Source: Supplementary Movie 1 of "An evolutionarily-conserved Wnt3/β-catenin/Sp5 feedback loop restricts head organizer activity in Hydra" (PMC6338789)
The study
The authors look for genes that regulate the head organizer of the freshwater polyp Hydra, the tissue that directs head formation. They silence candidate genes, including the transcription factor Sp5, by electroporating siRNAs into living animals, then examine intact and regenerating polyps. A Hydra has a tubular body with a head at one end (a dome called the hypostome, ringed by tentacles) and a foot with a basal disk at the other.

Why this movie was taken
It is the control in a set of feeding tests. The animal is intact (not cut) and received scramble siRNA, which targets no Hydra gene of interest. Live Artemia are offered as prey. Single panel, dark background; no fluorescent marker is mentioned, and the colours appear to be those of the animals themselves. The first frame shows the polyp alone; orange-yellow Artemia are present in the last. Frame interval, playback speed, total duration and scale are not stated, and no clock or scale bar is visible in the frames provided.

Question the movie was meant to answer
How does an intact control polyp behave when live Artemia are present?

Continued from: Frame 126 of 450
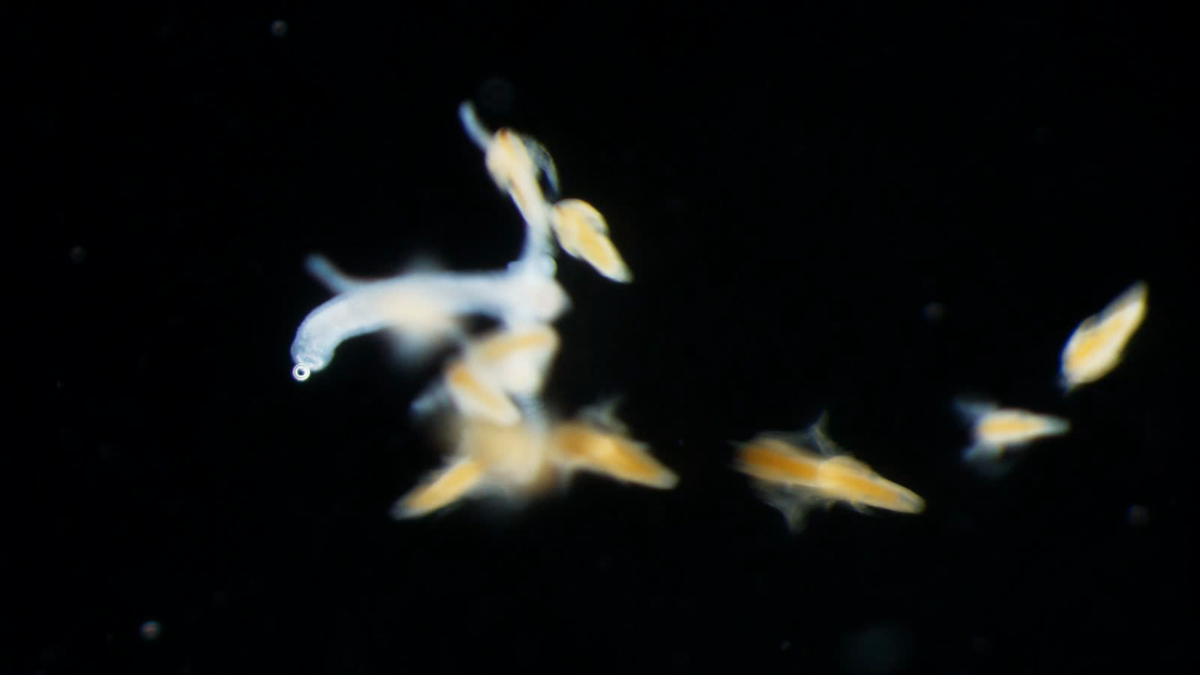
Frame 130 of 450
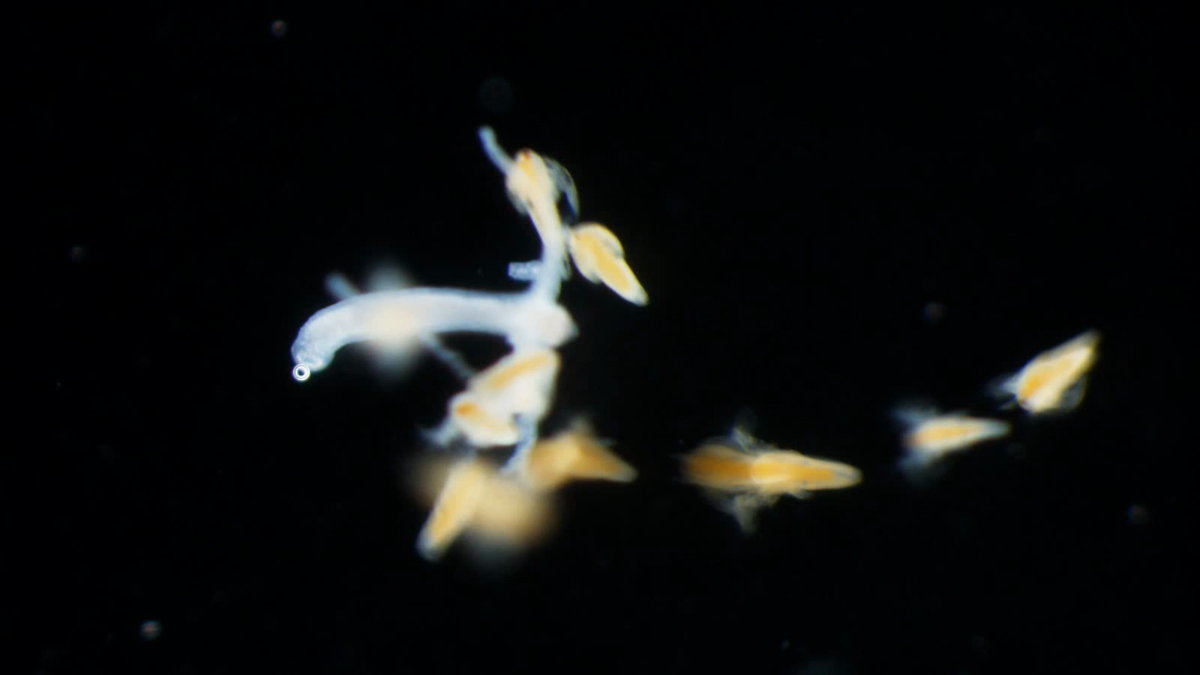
The polyp swings its head end and its catch together around the anchored foot. The hypostome, both tentacles and the retrieved captives all shift toward the side carrying the inner captives, while the basal disk stays put. Because prey and mouth move as a unit, this is column bending or a slight stretch rather than hauling. Epithelial contraction on one side could drive it, but several kicking Artemia pulling on a soft column, or a current, could too.

At the fork-ended tentacle, the proposed sixth capture swings its tail around while its front stays near the tentacle's end, as a tethered animal would, although the out-of-focus swimmer hides the contact itself. The Artemia from the head side brings its appendages up to the same tip, but it has stayed only briefly and its capture is unproven.

The fifth captive travels with the opposite tentacle, which strengthens the case for tethering. A short, beaded stub beside that tentacle's base is probably the short tentacle that contracted beside the hypostome earlier. The hypostome still shows no gape.

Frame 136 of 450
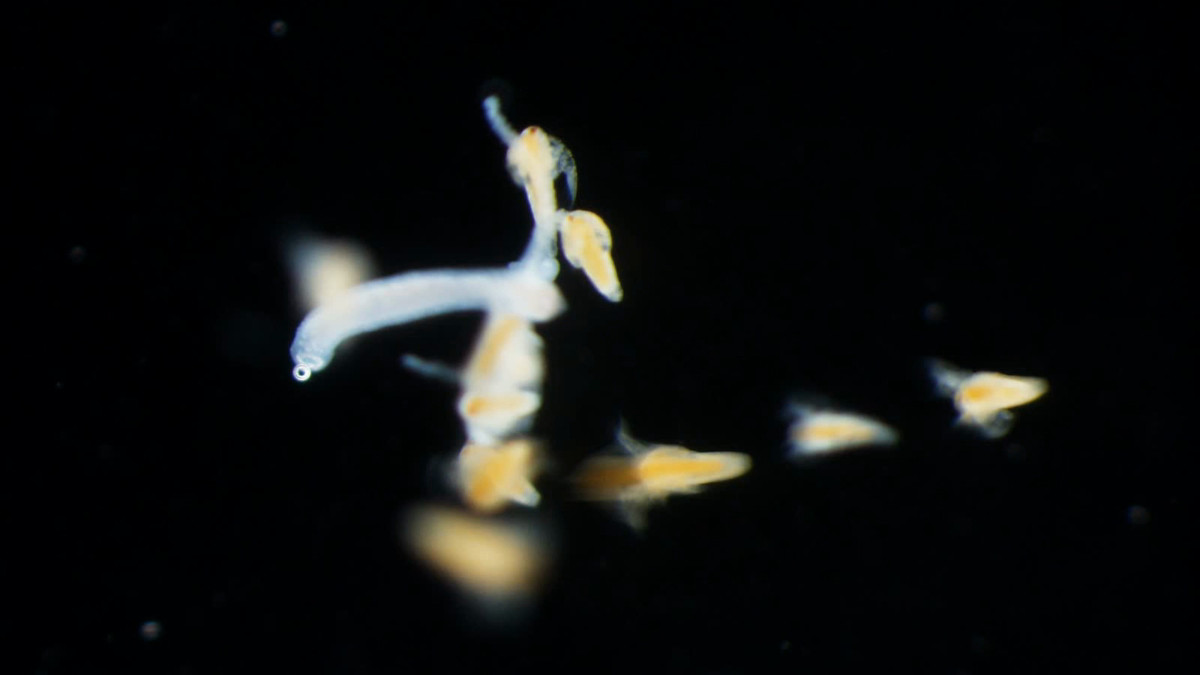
The polyp swings back on its anchored foot and probably holds one of the two Artemia at the fork-ended tentacle. The first keeps turning its tail while its front end stays near the tentacle tip. The second turns its front end away from the tip and crosses over the first, so it looks unlikely to be tethered. Late in the interval, the pair overlaps and closes up against the retrieved captives as the head returns toward its earlier position, moving away from them.

The exposed tentacle end disappears as this gap closes. Epithelial contraction could be drawing the prey in, but the swing of the head and bundle could close the gap by itself, and the overlapping animals could hide the tip. The inner captives realign beneath the head but gain little on the mouth, again fitting column bending more than transport. On the opposite tentacle, both captives travel with the shaft and remain attached.

Three more Artemia approach from the head side without contact. The hypostome remains a closed-looking cone, so swallowing has not begun.

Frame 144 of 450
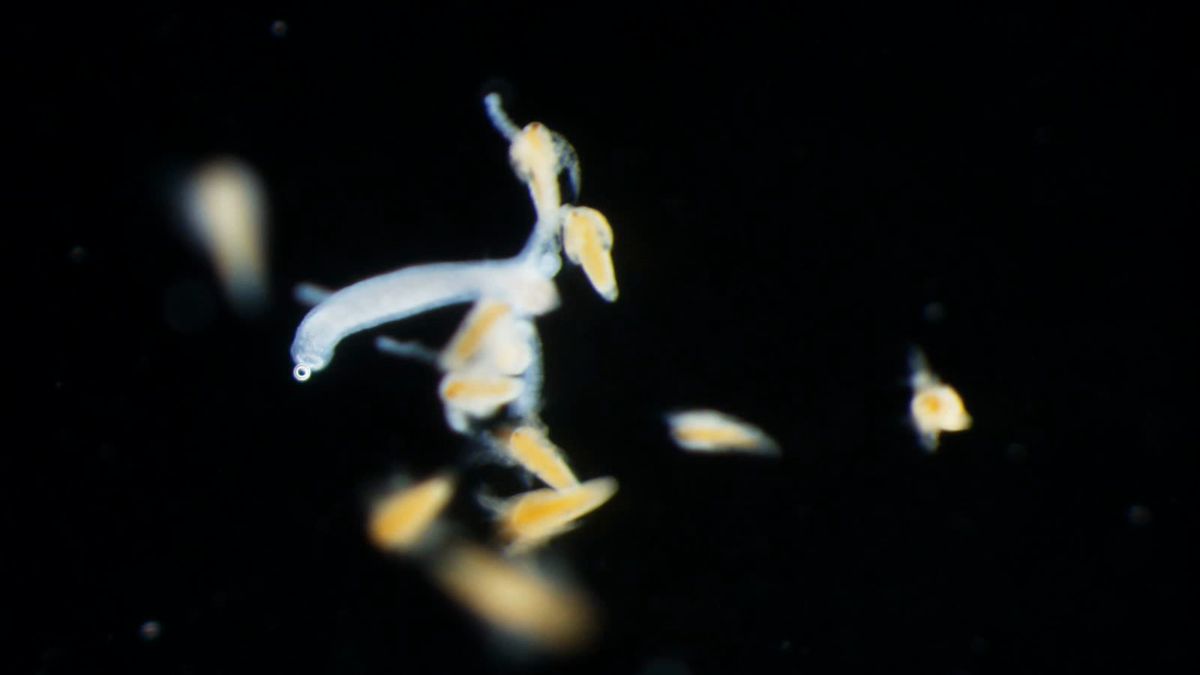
The polyp keeps only one of the two Artemia at the end of the former fork-ended tentacle. The overlapping pair separates: the one that came from the head side swims off footward, out of reach, while the first keeps its front end beside the tentacle tip and swings its tail headward. Its tail has now turned through a wide arc about one end, which fits a nematocyst tether. A gap reopens between this animal and the retrieved captives, so it has not been drawn in.

A newcomer from the head side swims in until it crosses the held animal's tail. It touches no visible tentacle, so it is not a proven capture.

The inner captives swing footward and slightly nearer the column, exposing a beaded tentacle along their head side. Tentacle contraction could be holding them in, though their own pull may tilt the bundle. The opposite tentacle keeps both its captives. The hypostome remains without a gape, so swallowing has not begun.

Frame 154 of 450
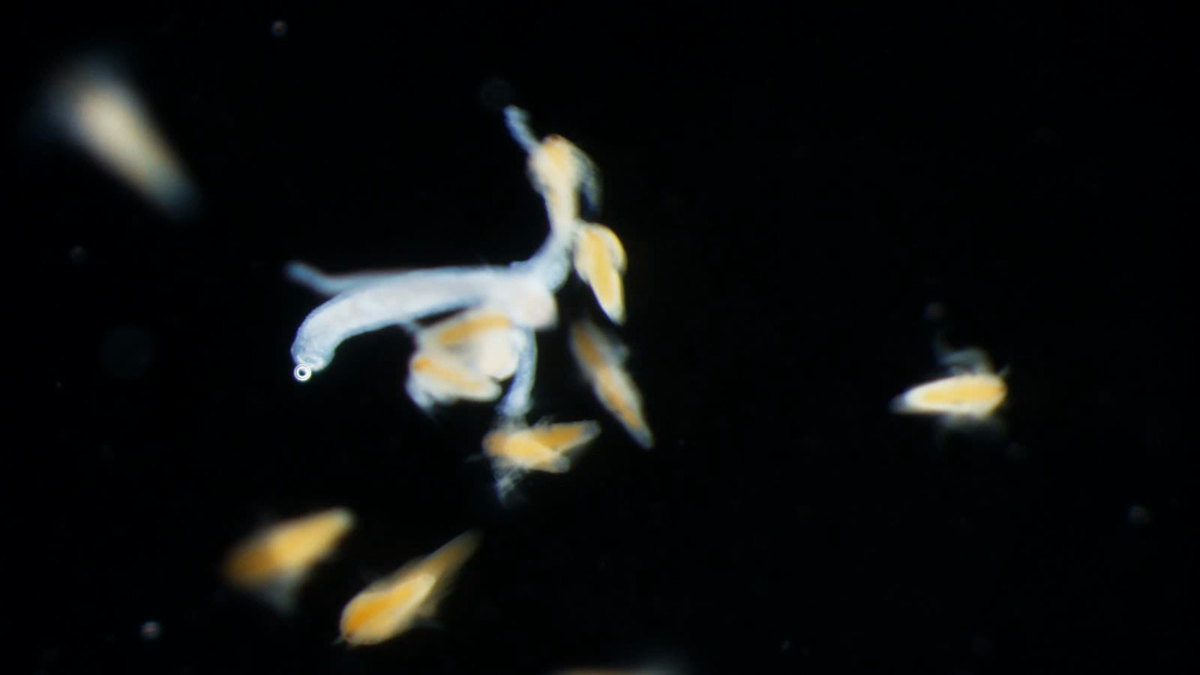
The polyp gathers its inner captives tighter against the column while the prey on the neighbouring tentacle still fights. The bundle slides footward and nearer the body wall. The thin tentacle end that projected from it first comes to lie against the column and then runs behind its edge, with only its base left in view, so it has slipped behind the body at least as much as contracted. This is tightening rather than delivery, because the bundle gains little on the mouth.

Its footward move also clears the beaded tentacle, which now visibly runs down to the outer Artemia. That animal swings crosswise, and its tail flicks, blending into doubled outlines, while its front end stays at the tentacle's end. This strengthens the case for tethering and suggests venom has not yet stopped it. The animal that crossed its tail swims away footward, confirming that it was not caught.

The empty tentacle along the column lifts slightly off it, with no prey. Another Artemia swims in past the hypostome to near the opposite tentacle's captives; contact is unproven, and no gape shows.

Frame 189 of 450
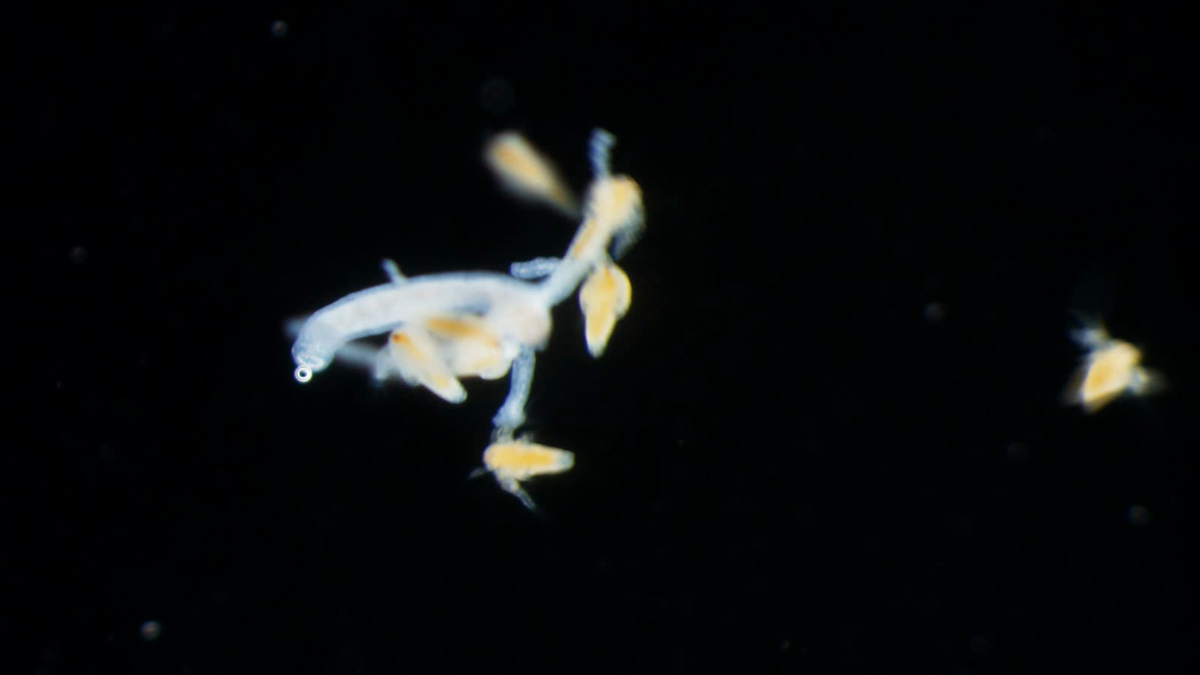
The polyp keeps its existing catch but adds nothing to it. The Artemia that had reached the opposite tentacle passes across its shaft and comes out on the far side, still out of focus and without visibly pulling on it, so it was probably at another depth. That tentacle meanwhile leans headward with both captives, as tethered prey should; its own contraction or their weight and kicking could tilt it.

The captive on the beaded tentacle first swings its tail, then holds nearly still late in the interval. Venom may be taking effect, but this could be a pause.

The inner bundle loosens slightly as its outer animal pivots, with no gain on the mouth. A short tip emerges over mid-column, in line with the thin tentacle end that had slipped behind the body, so it is probably the free end of the loaded tentacle reaching across rather than another tentacle. The empty tentacle sinks from beside the column to behind it, and a shaft that is probably its own comes into view on the side facing the bundle. A beaded, probably contracted tentacle shows near the head. These movements carry no visible prey toward the mouth and look like repositioning. The hypostome stays rounded without a gape, so ingestion still lags behind capture.

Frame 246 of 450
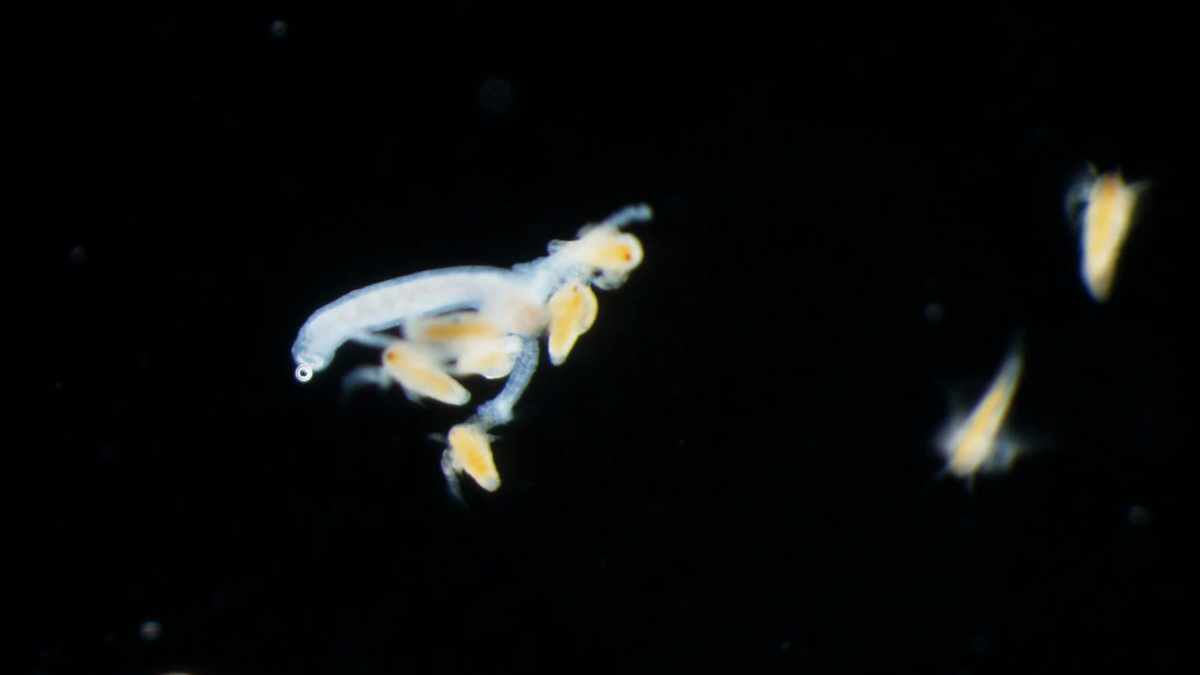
The polyp resumes hauling, now with the opposite tentacle. That tentacle shortens steadily and tilts headward, bringing both captives nearer the head together. Shortening while loaded favours epithelial contraction over the lean from weight or kicking considered earlier. The out-of-focus Artemia meanwhile swims away, confirming that it was never held.

The two tentacle ends on the far side of the column also go, but not in step. The short tip over mid-column is already shrinking while the one past the foot still extends, and the latter disappears only afterwards. Its shaft remains visible between the bundle and the column, so it has at least partly swung behind the body. This gives little support for one coordinated contraction of empty tentacles.

The beaded tentacle curves footward as its captive slowly turns its tail from pointing headward to pointing obliquely away from the column, without nearing the mouth. This slow pivot on a tether fits weakening prey but does not prove venom paralysis. In the inner bundle, the outer captive still moves a long antenna, so it is alive and not fully paralysed. No gape or swallowing is visible, but prey crowding the head makes the mouth harder to judge.

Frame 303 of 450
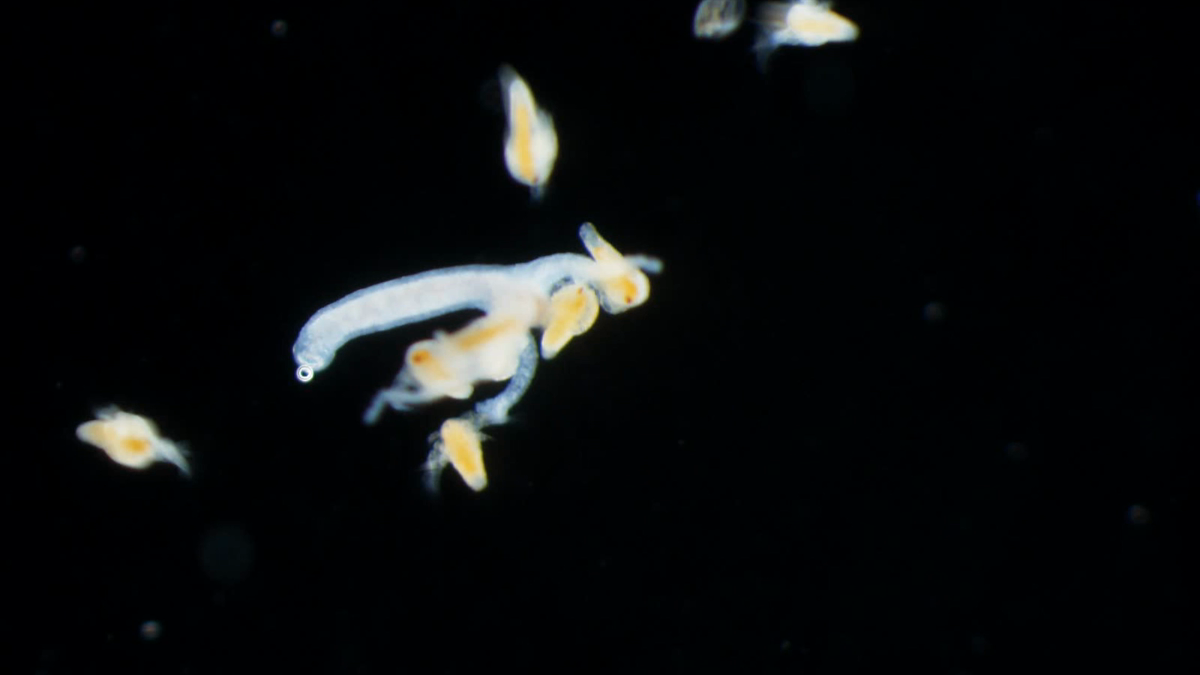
The polyp goes back to hauling in the inner catch. A thin tentacle end first swings out from behind the column near the foot, then draws in and bends away from the body. As it withdraws, the outer captive turns and packs against its neighbours, and the bundle tilts away from the body wall with its head-side end pressed to the base of the head. Epithelial contraction probably drives this, although the thin end passes behind the outer captive and could belong to the loaded tentacle or to the one that was empty before. The outer captive still moves its antenna early on, so it is not yet fully paralysed.

On the opposite tentacle, the tip swings down early and the outer captive pivots its tail outward, then largely holds that pose. A last struggle or tentacle bending could turn it; the later stillness fits venom but does not prove paralysis. The second captive edges closer to the head, while the one on the beaded tentacle barely advances.

Pale tissue now overlaps the bundle at the head, perhaps the hypostome meeting prey, but no lip or gape is resolved, so swallowing remains unproven. Passing Artemia touch no visible tentacle.

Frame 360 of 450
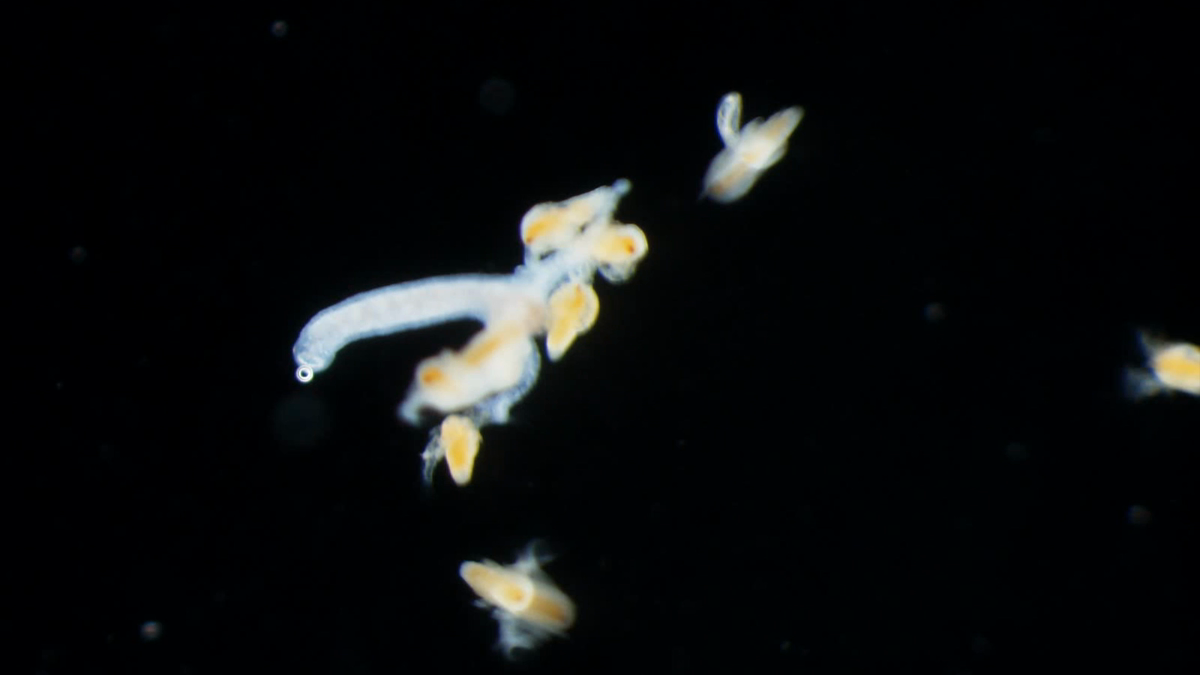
The polyp is still catching prey while hauling in what it already holds. An Artemia swims down to the opposite tentacle and stops against it near the head. It then stays there, its body turning and its appendages spread, and moves with the shaft when that tentacle tilts sharply away from the inner bundle late in the interval. Sustained contact and shared movement favour nematocyst tethering. Its kicking could cause the tilt, or the tentacle could be bending actively.

In the inner bundle, the free tentacle end keeps withdrawing until only a short hook remains, part of which may be the outer captive's antenna. This fits continued epithelial contraction. The curved, beaded tentacle and its captive also sit slightly closer to the bundle.

A swimmer overlaps that captive, then leaves, so it was not held, perhaps because the captive lay between it and the tentacle.

Pale tissue at the head stays broadly continuous with the bundle. However, a faintly pigmented patch, probably the hypostome, can still be made out between the bundle and the opposite tentacle with no prey visibly inside it. No lip is resolved and the column shows no clear bulge, so swallowing remains unproven.

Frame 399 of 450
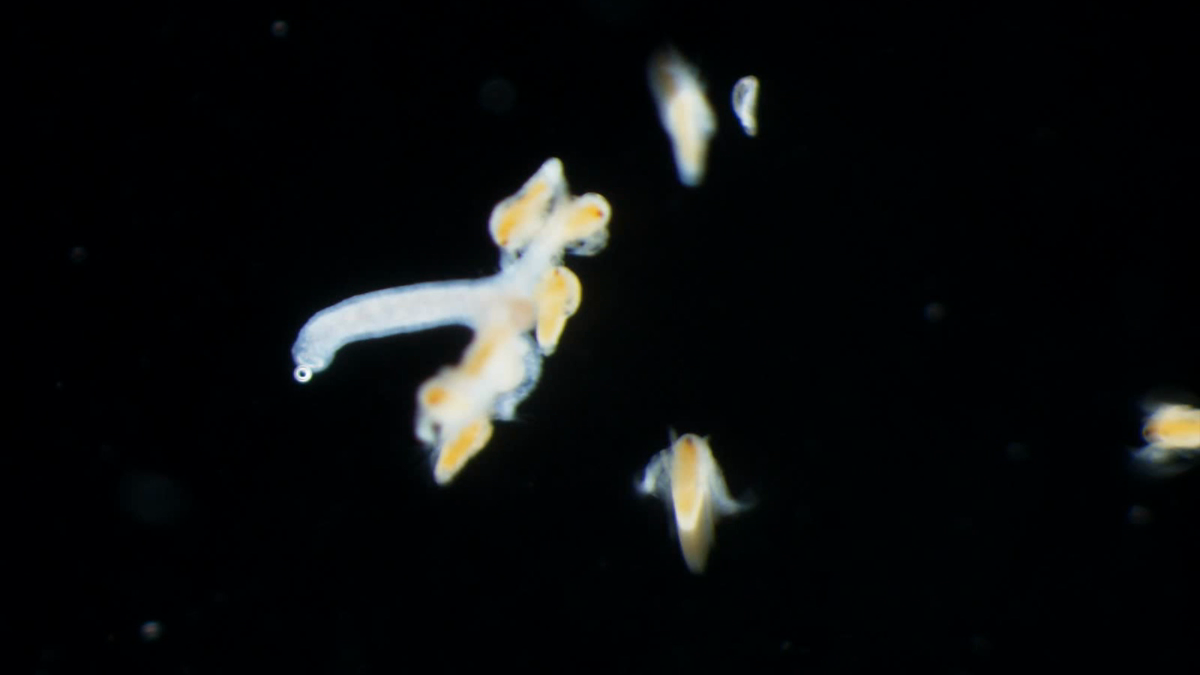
The polyp gathers its whole catch closer to the body, but still does not visibly swallow. On the beaded tentacle, the captive comes up against the inner bundle and its tail swings gradually footward, closing the gap that had separated them. The tentacle's epithelial contraction probably draws it in, finally advancing prey that had barely moved before.

The head also moves slowly toward the fixed basal disk with all its captives, so the column looks slightly shorter. Mild column contraction fits, although a tilt in depth would look similar. The opposite tentacle swings with the head and its thin tip retracts or slips behind its outer captive. The newcomer stays with that tentacle, strengthening the case for its capture.

The captives now mostly turn with the tissue, with little independent kicking, whereas a nearby swimmer turns and leaves without contact. This contrast favours venom taking effect, though tight tethering could also restrain them. The column shows no prey bulge and no lip is resolved.

